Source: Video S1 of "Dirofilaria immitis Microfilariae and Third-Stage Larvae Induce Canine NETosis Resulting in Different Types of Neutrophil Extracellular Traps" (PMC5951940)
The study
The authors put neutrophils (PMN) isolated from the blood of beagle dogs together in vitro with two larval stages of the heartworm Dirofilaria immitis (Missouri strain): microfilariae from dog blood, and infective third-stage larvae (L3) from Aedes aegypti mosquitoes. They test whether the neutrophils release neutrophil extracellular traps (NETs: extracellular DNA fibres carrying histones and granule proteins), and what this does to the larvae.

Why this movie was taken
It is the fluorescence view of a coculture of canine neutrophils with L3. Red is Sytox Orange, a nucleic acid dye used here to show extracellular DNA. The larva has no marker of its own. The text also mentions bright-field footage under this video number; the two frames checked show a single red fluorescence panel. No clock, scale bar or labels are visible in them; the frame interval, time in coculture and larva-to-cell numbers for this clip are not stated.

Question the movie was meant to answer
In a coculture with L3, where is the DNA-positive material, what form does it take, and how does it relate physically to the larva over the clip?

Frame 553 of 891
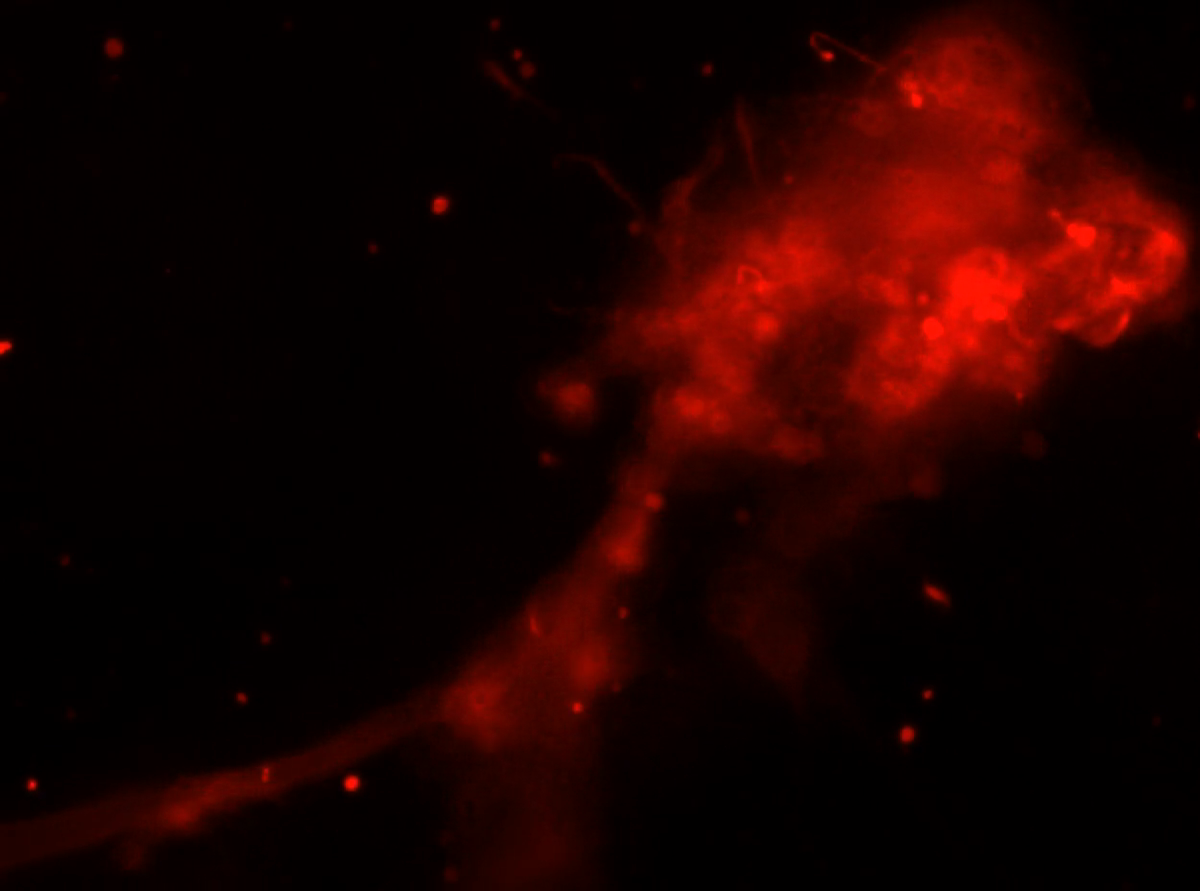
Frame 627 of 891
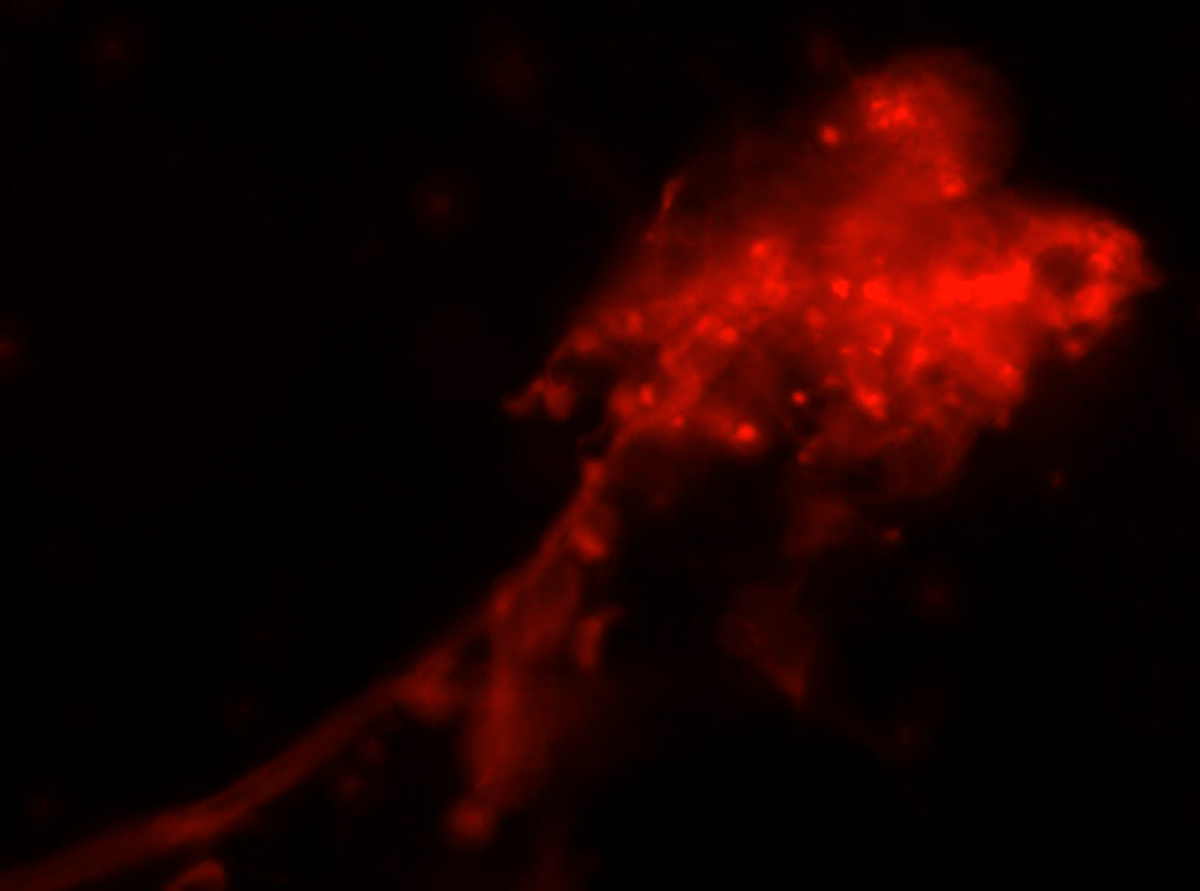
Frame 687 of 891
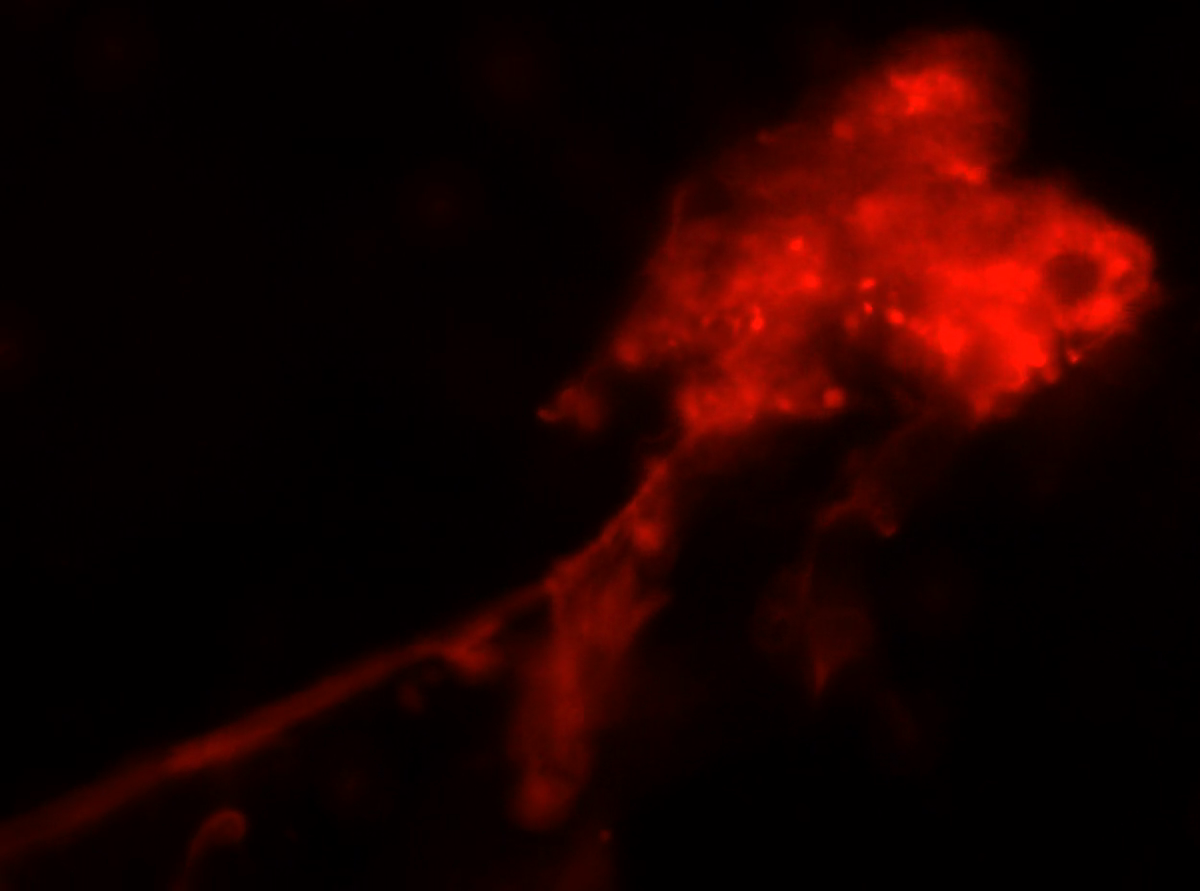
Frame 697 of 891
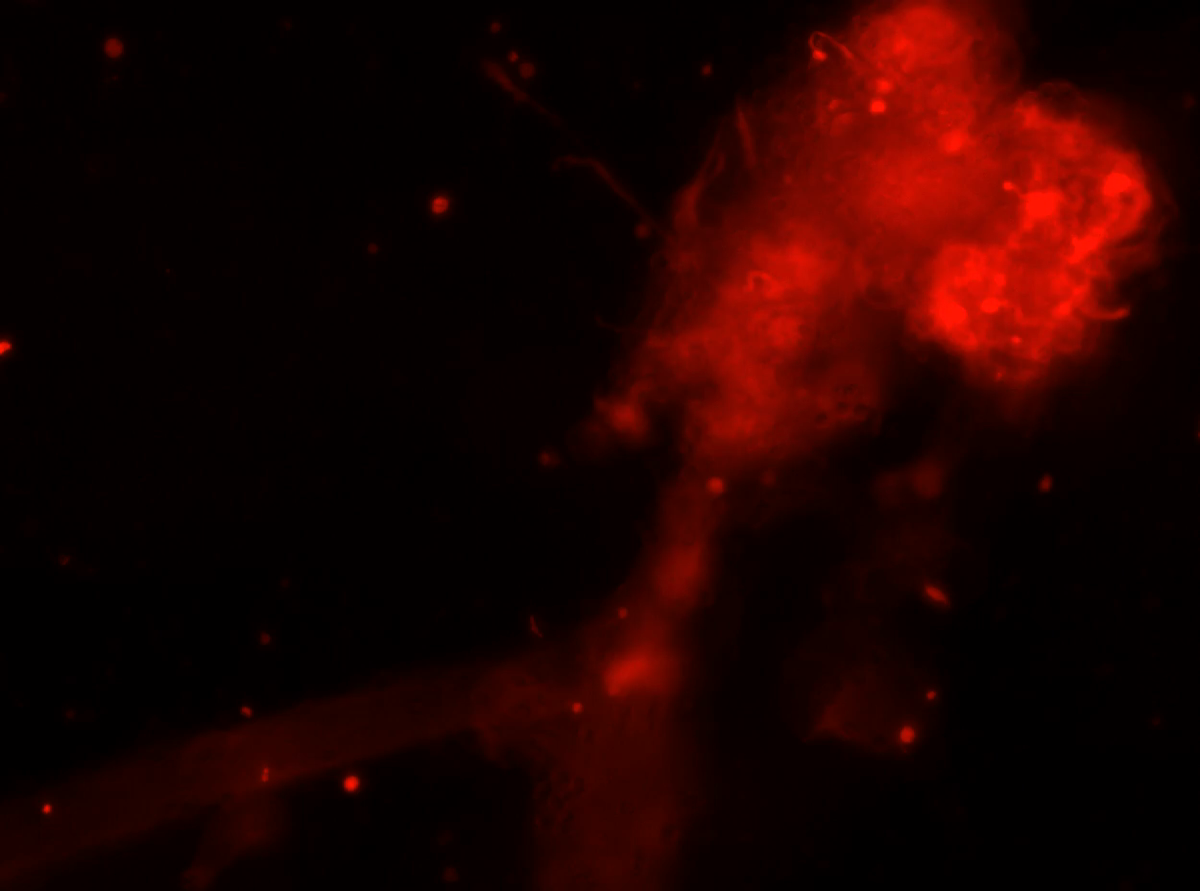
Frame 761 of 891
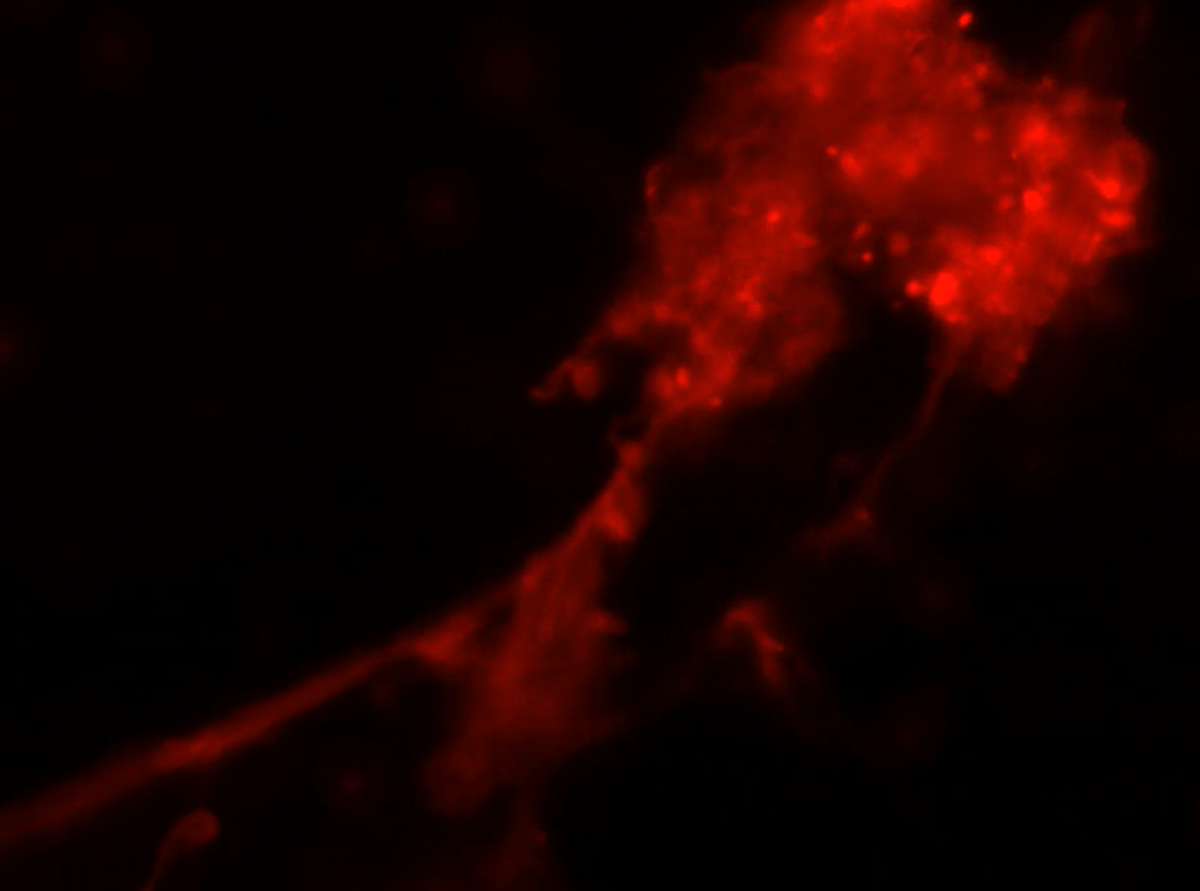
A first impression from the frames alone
A round hollow becomes a slit as the lobe rolls, as a tube turned from end-on to side-on would. Seen: the rimmed hollow is open at 585, pinched or hidden at 611, and nearly round from 627 to 687, about four nuclear widths across. It is gone at 697 as the lobe rolls. By 713–738 the same lobe shows an arched bright rim over a long dark crescent. Inference: a tubular cavity seen first along and then across its axis would do this, and an unstained larval body could fill it. A simple pouch or fold closing would look similar. The notes discuss the round outline but not the later slit as another view of it. It is the best candidate for the unseen larva, but there is no scale bar and no worm surface shows.

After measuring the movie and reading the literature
Dark pocket in DNA clump: fold, not tube
A dark round pocket in a clump of neutrophil DNA made in a culture with heartworm larvae comes and goes, but the later "slit" is mostly two separate gaps (13 of 17 frames), so soft folding and refocusing fit better than one worm-filled tube turning on its side.

What cannot be tested comes first. The larva is unstained, the film has no bright-field or depth, and automatic tracking of the rim failed its own check. So rotation was not measured directly, and what fills the hollow is unknown. All counts below come from one lobe in one movie.

The hollow is real. A dark pit lies in the lobe tip in 9 of 9 kept frames at 573-589 and 25 of 25 at 617-665. It is about 46 px across in the first window and 58 px in the second, roughly 4-5 nuclear-spot widths. It pinches at 611-613 without much change in the focus index. Its losses at 593-601, 671-675 and 697-705 coincide with refocusing on the substrate, judged from stationary debris, so disappearance at 697 is not evidence of rolling.

The slit is mainly two gaps. At 709-741 a tip pit is present in 17 of 17 frames and a separate neck pit in 13 of 17. The same pair is detected in 3 of 9 frames before the round phase, at 579-583, and the neck cleft is visible, open-sided, at 577, 585 and 587, with the same bright inner cluster and rim spot. The tip template from 579 matches 709-725 at 0.89-0.93 with no more than 10 degrees of in-plane rotation. The lobe therefore seems to return to an earlier shape, not to display a new face of one tube.

Evidence against this reading: the neck pit is absent as a closed pit in 25 of 25 round frames, so the cleft is not shown beside the roundest hollow; the neck template did not discriminate; and the core control reaches 0.88 at 689. Tube-turning is therefore unlikely (about 10%), not excluded.

The best account is soft folding of an aggregated NET with refocusing (65%). That a larva pulls on it is inferred. The hollow alone could still be a larval cross-section (15%): worm widths in the paper, about 2.4 to 5 cell widths, permit it, while filaments in focus across its place at 671-675 argue mildly against.

The paper shows an unstained L3 in or beside NET material (Fig 6C) and describes Video S1 only as entrapment. Its L3 plots (Figs 3C, 4B) do not bear on the hollow. The nearest other paper opened, on Haemonchus larvae, reports the same kind of clasping aggregates. Nothing is left to claim as new.

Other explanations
(1) One tube around a larva turning from end-on to side-on: about 10%. For: size is allowed (worm about 2.4 cell widths in Video 3; about 4-5 in Image S1B by eye); L3 is a dim band in Fig 6C2; the neck pit is missing in 25 of 25 round frames, so a new view of the cavity afterwards is not strictly excluded. Against: two pits in 13 of 17 slit frames, the pair already present in 3 of 9 frames earlier, landmarks returning, pinching and size change. (2) The hollow alone, not the slit, is a larval cross-section: about 15%. For: size, smooth outline. Against: no worm surface; pinches at 611; filaments in focus across its place at 671-675. (3) Focus alone: about 10%. It accounts for the losses at 593-601, 671-675 and 697-705 but not clearly for 611, nor for the change between 685 and 713 at similar debris sharpness (5.5, 6.9); that index saturates far from the substrate, so focus is not fully excluded. (4) Splice or saturation: no identical successive kept frames; 0.2-0.35% saturated pixels at 575-745; rejected.

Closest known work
Nearest, opened: PMC5951940, the source: same movie, L3 as a dim band along NETs, aggNET entrapment; no moving cavity described. PMC4661960 (opened, passages): Haemonchus contortus L3 in bovine aggNETs and clasp-like NETs; same kind of trapping, no cavity dynamics in the passages read. PMC5282800 (opened, passages): aggregated haemocyte traps round lungworm larvae; same limits. PMC7789620 (opened, passages): no L3 width found. PMC6279769, PMC12592133: search listing only, not opened. Left as new: nothing claimed; only an unexplained, deformable hollow in one lobe.

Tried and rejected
Needed but impossible here: bright-field of this lobe, depth stack, larval label. Rim tracking to estimate rotation: failed its positive check (forward-back error 7-75 px at 627-665 where the hollow is plain), not used. Bottom-hat width: merged with the core and gave nothing at 587 and 619; not used. Neck-cleft template: did not discriminate. Pit count with rim-relative boxes: works for the tip (51 of 51 frames over the three windows) but finds a neck pit only when it is closed: 3 of 9, 0 of 25, 13 of 17; boxes were set by hand. Whole-movie survey every 6 frames: 11 of 13 round, deep outer pits at 589-685, others at 307 and 505; elongated outer pits also at 229-343, so slits are not specific to what follows the round hollow. First survey script gave no output. Size test: worm-to-cell ratios in the paper differ about twofold, so not decisive.

